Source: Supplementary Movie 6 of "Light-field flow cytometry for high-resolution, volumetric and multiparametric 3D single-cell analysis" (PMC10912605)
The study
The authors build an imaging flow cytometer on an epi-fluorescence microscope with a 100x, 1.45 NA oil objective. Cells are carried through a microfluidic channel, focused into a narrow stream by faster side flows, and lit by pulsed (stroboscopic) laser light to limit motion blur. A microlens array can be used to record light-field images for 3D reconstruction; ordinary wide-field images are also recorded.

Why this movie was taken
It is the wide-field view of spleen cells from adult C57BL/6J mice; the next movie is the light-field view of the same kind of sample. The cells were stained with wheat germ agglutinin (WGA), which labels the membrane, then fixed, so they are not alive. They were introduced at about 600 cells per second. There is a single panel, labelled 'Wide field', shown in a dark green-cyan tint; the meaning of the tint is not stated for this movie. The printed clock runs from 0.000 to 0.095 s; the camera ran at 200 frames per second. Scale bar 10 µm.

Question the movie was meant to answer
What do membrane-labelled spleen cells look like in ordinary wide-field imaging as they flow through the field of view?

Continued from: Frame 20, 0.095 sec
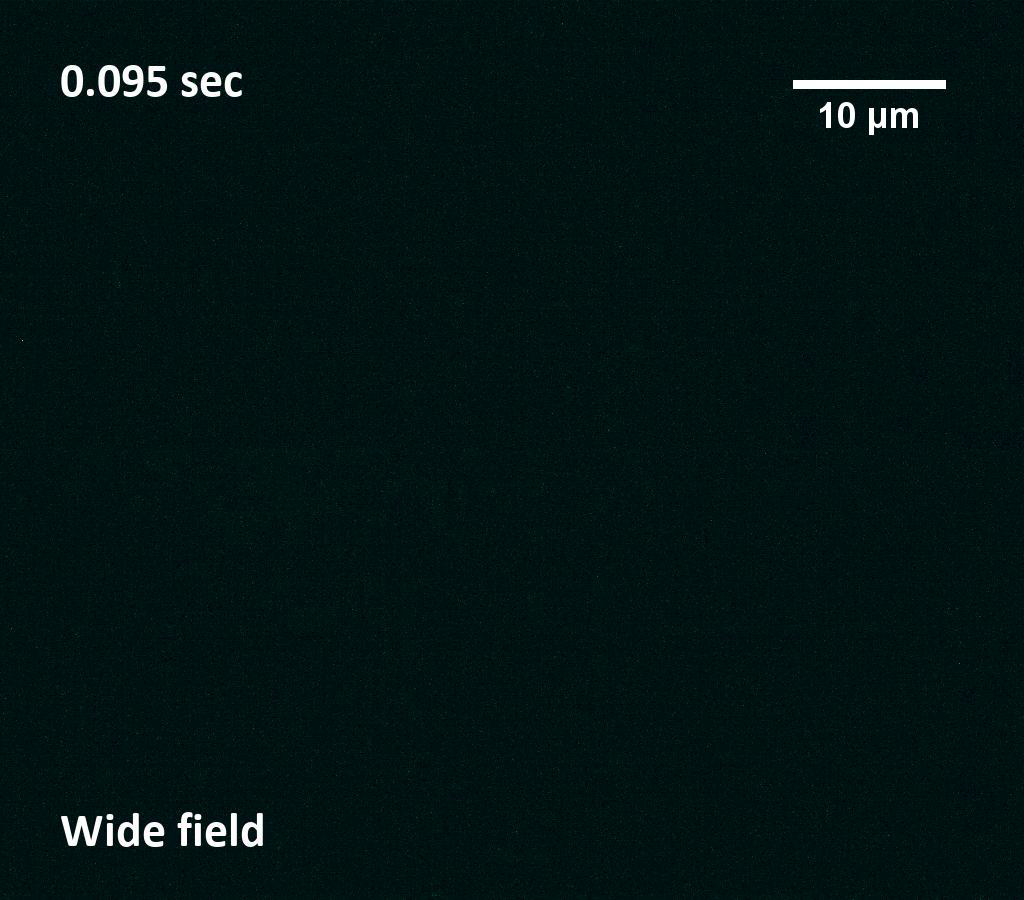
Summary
Spleen cells, and smaller bodies probably shed from them, pass as a fixed suspension. WGA binds sialic acid and N-acetylglucosamine in their surface coat. Fixation holds their shape, so the changes between views come from transport and new arrivals, not cell behaviour.

No body was visible at 0.000, 0.020 or 0.095 s. A lumpy cell or cluster passed at 0.005 s, a rimmed body with attached glow at 0.010 s, and a narrow body at 0.015 s. Defocused cells or bodies dominated at 0.030–0.035, 0.045, 0.055 and 0.080–0.090 s, and faint discs with central spots accompanied sharper bodies at 0.010, 0.015 and 0.065 s, showing that the stream has depth. Partial or nearly complete membrane rims appeared at 0.040 and 0.065 s, and an asymmetric pair at 0.050 s. Small bodies, possibly platelets, fragments or deformed red cells, were prominent at 0.025, 0.060, 0.070 and 0.075 s. The near-focus cell that left after 0.065 s travelled at least about 6 mm/s. In these twenty views no cell was convincingly seen twice, although the small bodies at 0.070 and 0.075 s could be one particle moving 45 µm, at 9 mm/s. That speed does occur: later in the same recording (0.135–0.140 s) one distinctive body reappears about 45 µm farther along.

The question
The movie answers partly. Near focus, WGA marks spleen-cell membrane as a thin, uneven rim around a dimmer interior, best at 0.065 s (about 9 by 8 µm) and less completely at 0.010 and 0.040 s. Brighter patches sit on some rims, and some bodies appear joined (0.005, 0.050 s). Away from focus, membrane light merges into centre-bright glows or discs up to about 19 µm wide (0.030, 0.055, 0.080, 0.085 s), hiding true size and surface. Even in focused cells, light from above and below fills the interior. Lymphocytes cannot be told from other cells by WGA alone, and twenty views are too few to describe the population.

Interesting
1. The best-outlined cell carries a much brighter body, about 3 µm wide, at one pole (0.065 s). Multivalent WGA may have gathered glycoproteins into a cap before fixation, or a platelet may have adhered. The patch is clear; its cause is uncertain. Comparing cells fixed before and after staining, with a platelet marker such as CD41, would help separate these.

2. Several bodies look attached (0.005, 0.050 s, perhaps 0.010 s). They could be immune contacts preserved from the spleen, lectin-induced clumps or overlaps in depth. In other work WGA clumped leukaemia cell lines but, at the same dose, not normal human white cells [PMC6393371], so clumping here cannot be assumed. Confidence in real attachment is moderate at best. Light-field reconstruction would test overlap; mixing two differently dyed suspensions before staining would reveal pairs formed afterwards.

3. Small WGA-rich bodies recur (0.025, 0.070, 0.075 s; the last two may be one). They may be platelets, shed membrane or lectin clumps. Their small size is fairly secure, their identity is not. CD41, TER-119, annexin V before fixation, a DNA dye and a WGA-only control could sort them.

